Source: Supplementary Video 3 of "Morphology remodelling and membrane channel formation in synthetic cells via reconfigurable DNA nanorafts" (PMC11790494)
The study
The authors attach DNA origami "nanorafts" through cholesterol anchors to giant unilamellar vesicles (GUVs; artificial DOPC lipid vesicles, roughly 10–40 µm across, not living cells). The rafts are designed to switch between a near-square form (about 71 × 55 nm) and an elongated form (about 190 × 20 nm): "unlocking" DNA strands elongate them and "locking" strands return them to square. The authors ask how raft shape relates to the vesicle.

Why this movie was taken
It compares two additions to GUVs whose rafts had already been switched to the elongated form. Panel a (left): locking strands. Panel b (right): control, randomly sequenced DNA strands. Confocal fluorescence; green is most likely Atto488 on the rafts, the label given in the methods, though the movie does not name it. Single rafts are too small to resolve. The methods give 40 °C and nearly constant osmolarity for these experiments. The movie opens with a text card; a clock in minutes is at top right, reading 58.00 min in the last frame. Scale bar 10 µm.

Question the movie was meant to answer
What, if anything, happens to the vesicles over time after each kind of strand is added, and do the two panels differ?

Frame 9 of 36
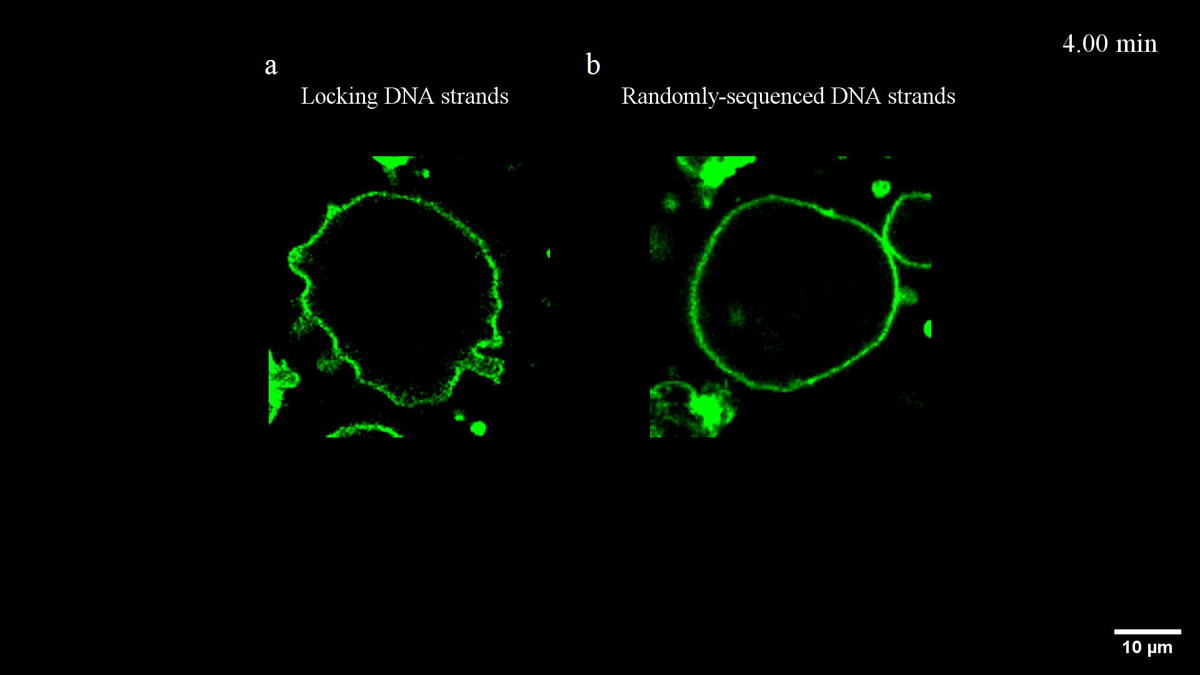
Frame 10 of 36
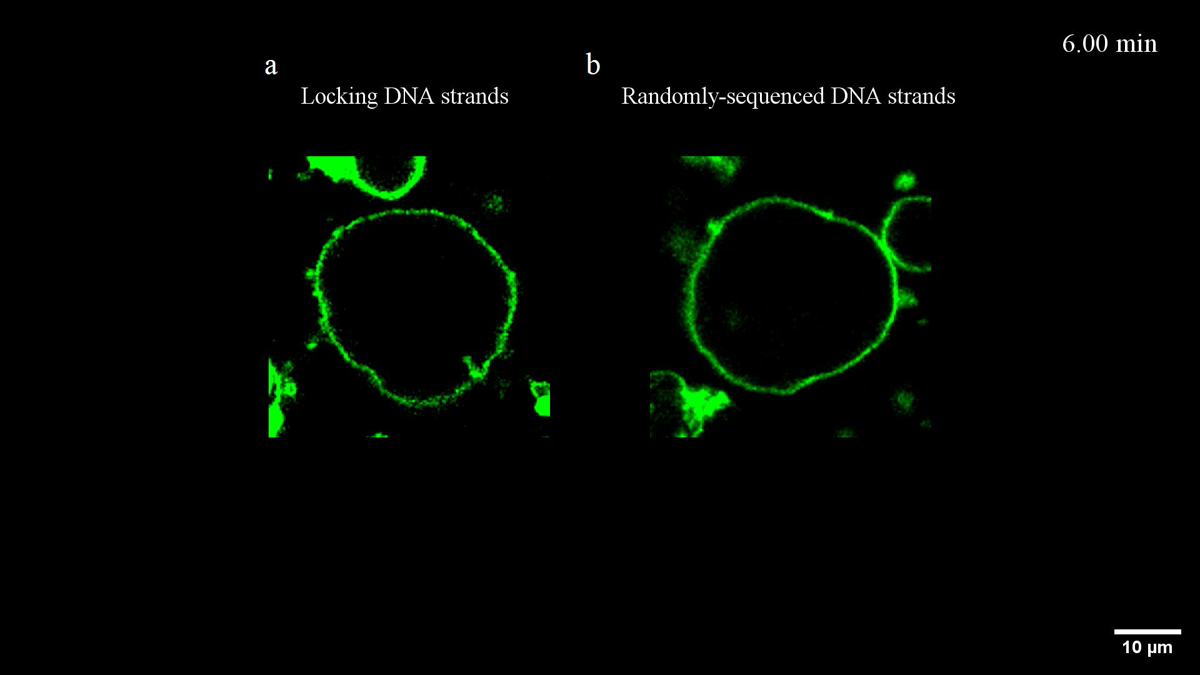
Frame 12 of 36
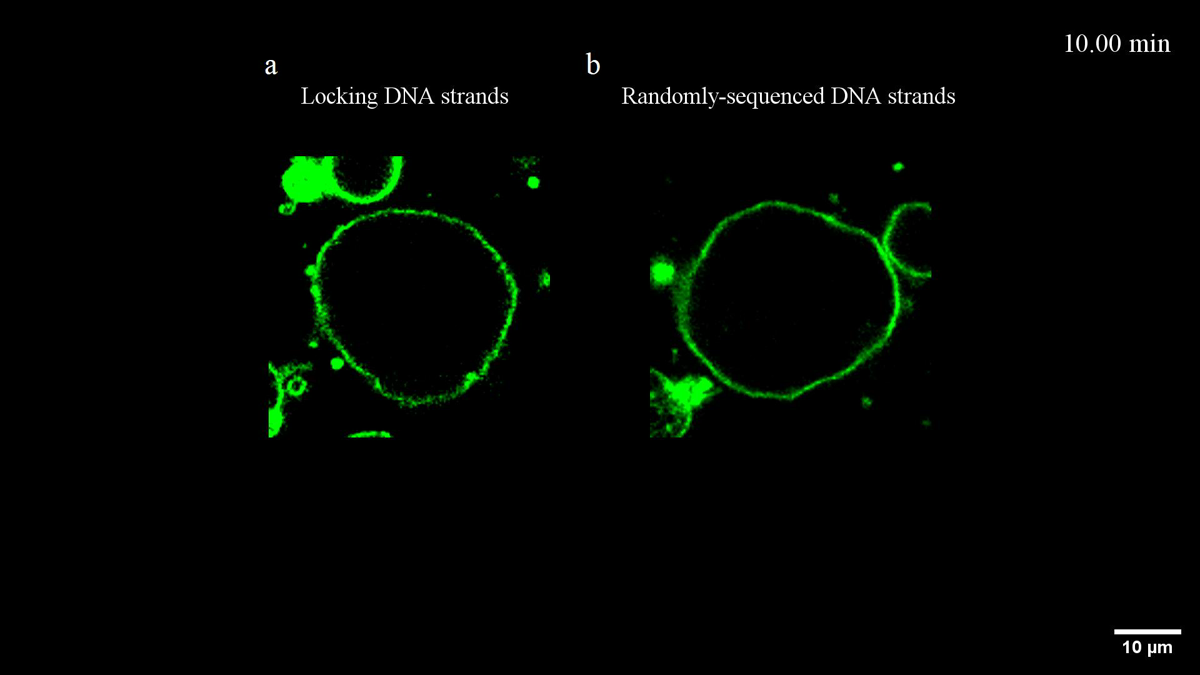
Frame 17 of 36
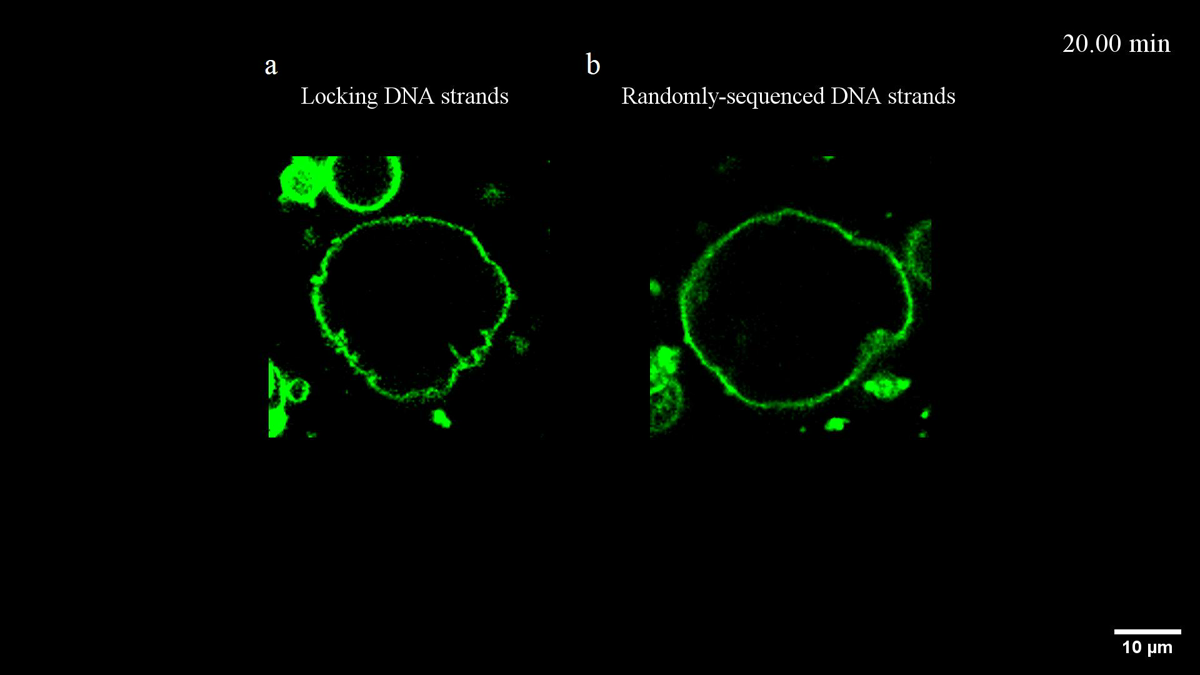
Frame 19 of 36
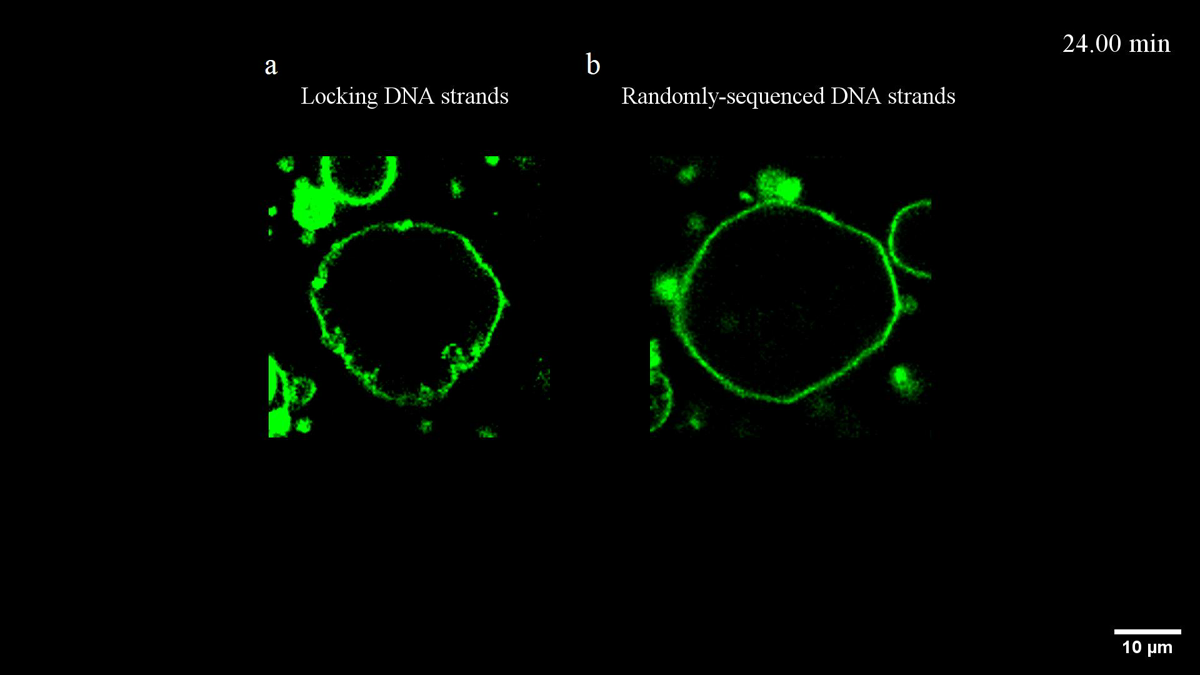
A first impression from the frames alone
Folds keep their sites but reverse direction, from outward buds to inward folds. Seen: at 0-4 min the lower flank carries a boxy, loop-like outward bud, and the opposite lower flank has kinks and outward stubs. At 6 min a tuft points into the lumen at about the bud site. From 14 min inward folds grow at both places, and they become the lasting granular patches. Known: objects crowded on the outer leaflet usually favour outward bending, so inward storage needs another cause, such as negative effective curvature from the rafts, volume change or adhesion. Inference: the spare membrane may be re-stored inward rather than removed. Raft closure could pass through a mixed state that reverses the preferred curvature. The field shifted at 6 min, so the bud and the tuft may not be the same membrane.

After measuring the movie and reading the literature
Inner patches appear where buds and dents were
In one artificial vesicle that became round, bright material collected inside the wall at the same lower places that earlier had outward buds and dents, but no bud was seen turning inside out and the cause is untested.

Two needed tests cannot be run on this file: depth stacks, to show that bud and fold are the same membrane, and a lipid dye, to show that the patches are membrane. One supplement with individual vesicles (MOESM9) was not opened. All claims below concern one locking-strand vesicle.

What is seen. At 0-4 min the vesicle carries a boxy outward loop on the right lower flank and outward stubs on the left. By 24-34 min both flanks hold granular material inside the wall and the upper half does not. Three of three late inside peaks lie within 10 degrees of an early outside peak (r 0.65, circular-shift p 0.008). Conversely only three of six early outside peaks became patches, and early dents predict them equally well (r 0.64). Sites are few and windows were chosen after viewing.

What is not seen is a bud turning over: zero cases. Between 4 and 6 min the centre jumps, new neighbours enter and every outward lobe flattens. Inside signal was already present beside the right bud. The 6-min tuft fades, leaving the right site nearly bare by 10-12 min, and dents at 0-4 min do not match dents at 12-18 min (r 0.27, p 0.16).

Later, dents of 1-2 um sit on both flanks at 12-18 min, and all three late patches lie within 10 degrees of one. On the left, between 18 and 20 min, the dent shrinks from 2.0 to 0.6 um as inside signal rises from 2.3 to 15.4. On the right the dent stays while inside signal rises, so closure is seen on one of two flanks. The traced area falls 28%, about a quarter of it at a field shift.

I infer, at about even odds, that dents tuck spare membrane inward. Inward material also appears in two of two vesicles measured without locking strands, which disfavours a special half-closed raft state. But neither of those outlines shrank as it appeared, so shrinkage is not required and the cause is open. A plane change remains a serious rival.

Nearest known work: vesicles storing area as inward tubes while the mother shrinks (PMC6081385); also checks. What is left as new is the site coincidence in one vesicle.

The source paper reports recovery; the passages read do not discuss fold direction. Fig. S25 pictures several round vesicles with green inside, uncounted. Video 1 repeats images under different clock times; this movie does not.

Next: depth stacks with lipid dye through 0-20 min, in at least ten vesicles.

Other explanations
1) Plane change or rotation at 4-6 min, with buds and folds at different depths: about 30% as the explanation of the whole sequence, about 65% as contributor to the 4-6 min step. For: joint loss of every lobe, centre jump, correlation 0.30; inside signal of 10-13 beside the bud from the start on the right, which partly meets the reader's own refutation. Against: 14-24 min growth has no comparable jump; sites keep their angles within 10 deg.
2) Mixed raft state flips preferred curvature (the reader's idea): about 8%. For: it happens after locking strands. Against: inward material in 2 of 2 measured vesicles without locking; right site nearly bare on both sides at 10 min (3.1 out, 5.3 in). Raft state is not measured, so it is disfavoured, not refuted.
3) Raft aggregates or debris, not folds: about 12%. For: only rafts are labelled; debris is common outside. Against: loops and threads joined to the wall at 14-24 min; fixed angles for over 30 min. Not separable without lipid dye.
4) Repeated frames: rejected for this movie, highest pair correlation 0.83.

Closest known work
Nearest: PMC6081385 (passages read): charged electroformed vesicles form inward nanotubes on deflation while apparent mother area falls. Same: inward storage with a shrinking outline. Differs: no rafts, no earlier buds; pure DOPC showed no preferred direction.
PMC10859933 (passages read): osmotic deflation gives inward spherical buds and a smaller mother. Differs: no DNA, sugar asymmetry, upper hemisphere, no site memory.
PMC5824810 (passages read): DNA origami on DOPC vesicles gives outward tubes, shallow evagination/invagination or inward tubes depending on origami curvature. Differs: fixed shapes, no switch within a vesicle.
PMC12376574, PMC8306738: openings only, not opened.
PMC11790494: source paper, read in part.
Left as new: only the coincidence of early bud/dent sites with later inside patches, in 1 raft-switched vesicle.

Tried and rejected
Against my reading: outside signal at 6-12 or 12-18 min does not predict patches (r 0.03 and 0.27, p 0.34 and 0.14), dents at 6-12 min only weakly (r 0.46, p 0.053), and early dents do not match 12-18 min dents (r 0.27, p 0.16), so site continuity is broken in between; a 6-12 min inside peak at 176 deg (10.7) matches no later patch peak. Right dent did not close; control and Video 1a show inward material without a shrinking outline. Threshold segmentation failed at frame 12, replaced by polar trace. No repeated frames in this movie. Saturation about 3% of near-wall pixels in the frames measured.

